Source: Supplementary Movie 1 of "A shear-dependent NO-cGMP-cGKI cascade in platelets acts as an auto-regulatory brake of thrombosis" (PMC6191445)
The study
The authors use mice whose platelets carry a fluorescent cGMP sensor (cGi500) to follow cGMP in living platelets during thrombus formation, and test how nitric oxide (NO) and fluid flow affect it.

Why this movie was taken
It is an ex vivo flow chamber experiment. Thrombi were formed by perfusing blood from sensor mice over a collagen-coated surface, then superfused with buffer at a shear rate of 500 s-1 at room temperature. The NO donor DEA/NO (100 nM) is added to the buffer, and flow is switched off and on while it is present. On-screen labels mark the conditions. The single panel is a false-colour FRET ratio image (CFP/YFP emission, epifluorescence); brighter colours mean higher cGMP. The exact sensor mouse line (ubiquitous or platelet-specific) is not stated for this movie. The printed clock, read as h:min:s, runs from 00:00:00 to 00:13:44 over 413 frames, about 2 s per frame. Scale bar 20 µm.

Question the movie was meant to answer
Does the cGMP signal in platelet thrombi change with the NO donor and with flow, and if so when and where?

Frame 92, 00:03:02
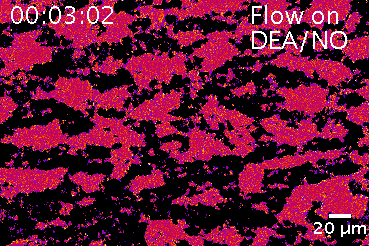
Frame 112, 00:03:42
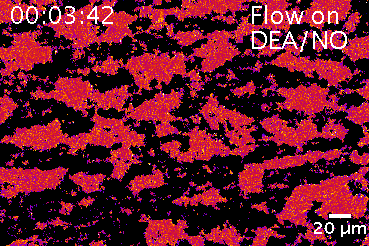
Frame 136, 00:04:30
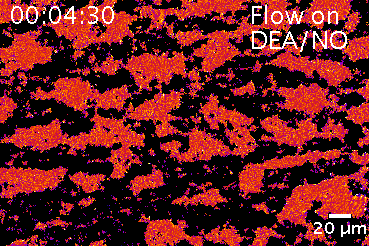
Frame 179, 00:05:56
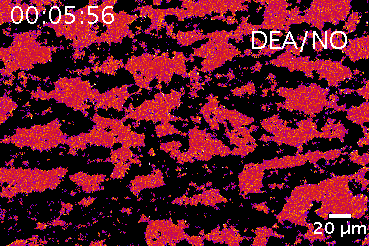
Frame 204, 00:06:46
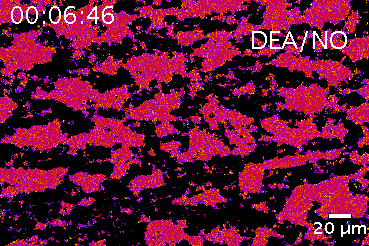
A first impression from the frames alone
NO-driven cGMP in adherent platelets needs flow: it collapses within seconds of a stop, with donor still present, and returns on restart. Seen: with flow alone the CFP/YFP ratio stays near rest. With DEA/NO and flow it rises. Two stops (labels at 5:48 and 9:52) each remove about nine-tenths of the rise within roughly 10-16 s while DEA/NO is still marked, and one restart (7:38) restores it. Thrombus outlines hold, so detachment or a large focus change is unlikely. Established: NO-sensitive guanylyl cyclase makes cGMP and phosphodiesterases clear it; DEA/NO decays over minutes, too slowly to explain these falls. Inference: flow gates cyclase output, either because shear sensitises the NO-cGMP pathway or because flow renews NO that is lost near the platelets. If shear acts, the cGMP brake would be strongest where a growing thrombus feels most flow, a possible auto-regulatory limit on growth.

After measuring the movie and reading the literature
Platelet cGMP response to NO needs flow
In 49 of 50 clots of mouse platelets in one movie, the cGMP signal driven by a nitric oxide donor fell at both stops of the flow and came back on the one restart, which is what the source paper already reports and plots.

Platelets that have built a clot on collagen hold cGMP high only while NO-containing buffer flows over them. What this movie cannot test comes first: NO was not measured and force was not varied apart from delivery, so it cannot say whether platelets sense shear or need fresh NO.

What is seen is clear. Of 50 thrombi in this one field, 49 rose with DEA/NO, fell at the first stop, rose on the single restart and fell again; 48 lost at least 70% of the rise at both stops. The exceptions are two small clusters. The mean goes from about 102 to 125, 104, 127 and 105, and stays down for four minutes. Nine-tenths of the fall takes about 18-22 s after the first stop label and 12 s after the second, a little slower at stop 1 than the first reader said. Edge and core move together, no front crosses the field and the image does not shift.

It is also the paper's headline. The text gives about 20 s and cites this movie; Fig. 1b plots the protocol. Other experiments supply the controls: flow alone does nothing, cyclase knockout nearly abolishes the response, CFP and YFP move oppositely. ODQ under flow lowers cGMP equally fast, so flow changes production and not clearance. The brake is in the title and Discussion; this movie does not test it.

Force or supply remains open. Against supply alone, flow sensitivity persists at higher donor doses and with cyclase stimulators. For supply, suspended platelets respond without shaking, blockers of known force sensors do nothing, and a diffusion sketch empties near-wall NO in seconds. That sketch works only for a middling, unmeasured sink; weak sinks are too slow. In smooth muscle, NO but not CNP signals need flow, which either view predicts. A reviewer raised NO depletion and the authors replied without measuring NO; a 2022 review leaves the link to NO open. So the interpretation is partly supported: cyclase gating is well supported, its cause is not.

One unreported detail is a field-wide ripple of about 10 s, present only with NO and flow. I infer the syringe pump; it fits both views.

The other opened movies do not switch flow. The finding is real and not new.

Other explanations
1) Flow renews NO at the wall, no force sensing (about 40% as sole cause). FOR: a one-dimensional sketch with assumed NO diffusivity 3000 um2/s, channel 100-200 um and surface sink 20 um/s halves wall NO in 3-4 s; graded shear (Fig. 1d) also changes delivery; suspended platelets raised cGMP statically from 2.5 to 4.4 and only to 5.4 with vortexing, duplicates; blockers of TRPC3, stretch channels/Piezo1 and beta3 integrin had no effect, so no sensor was found; smooth muscle cells show flow dependence with NO but not with CNP, which persists without flow, as either hypothesis predicts. AGAINST: the sketch fits only some sinks: at 5 um/s half-time is 14-28 s, too slow, and at 50 um/s or more it is under 1 s; sink unmeasured. Flow sensitivity at 250 and 500 nM donor, although the 500 nM trace mostly declines before flow stops; flow-sensitive NO-GC stimulators.
2) Optical, focus or motion artefact (under 2%). AGAINST: shift at most 0.15 px, edge and core agree, CFP/YFP opposite and knockout.
3) Donor exhaustion (under 1%). AGAINST: restart gives 109% of the first swing.
4) Flow suppresses PDE or export (about 3%). AGAINST: fast ODQ fall under flow, no effect of MK-571.

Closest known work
Nearest: PMC6191445 (opened; source). Same finding, mechanism and brake proposal. Left as new: only the per-thrombus count and an unreported 10 s ripple, probably the pump.
PMC4565127 (opened): 2015 abstract, same group; NO raises cGMP in thrombi under flow, brake proposed; no stop-start result.
PMC9688146 (opened): 2022 review; repeats shear dependence and says whether it is NO-mediated or NO-independent remains open.
PMC5855834 (opened): model of platelet NO/cGMP, NO half-maximal for the cyclase 11 nM; no flow passage found.
PMC9914232 (opened): cell factors acting on the cyclase; no match for shear.
PMC13616743 (opened): arteriolar cGi500 imaging; cites the source, no platelet flow-stop test found.
PMC3395022, PMC535342 (not opened): smooth-muscle cGMP sensitivity; platelet NO in a flow system.

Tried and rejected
Drift and focus: no shift. Repeated frames: none. Colour saturation: under 0.3%. Edge-to-core delay or travelling front: none. Thrombus size: weak, r = 0.12. Residue after stops as retained cGMP: explained by drift, approximately. Thresholded area changes with the signal, so a constant mask was used. Ripple: a first filter let the flow transients leak in; polynomial detrending within segments gave 10.3 and 10.5 s; kept as real, not as biology.

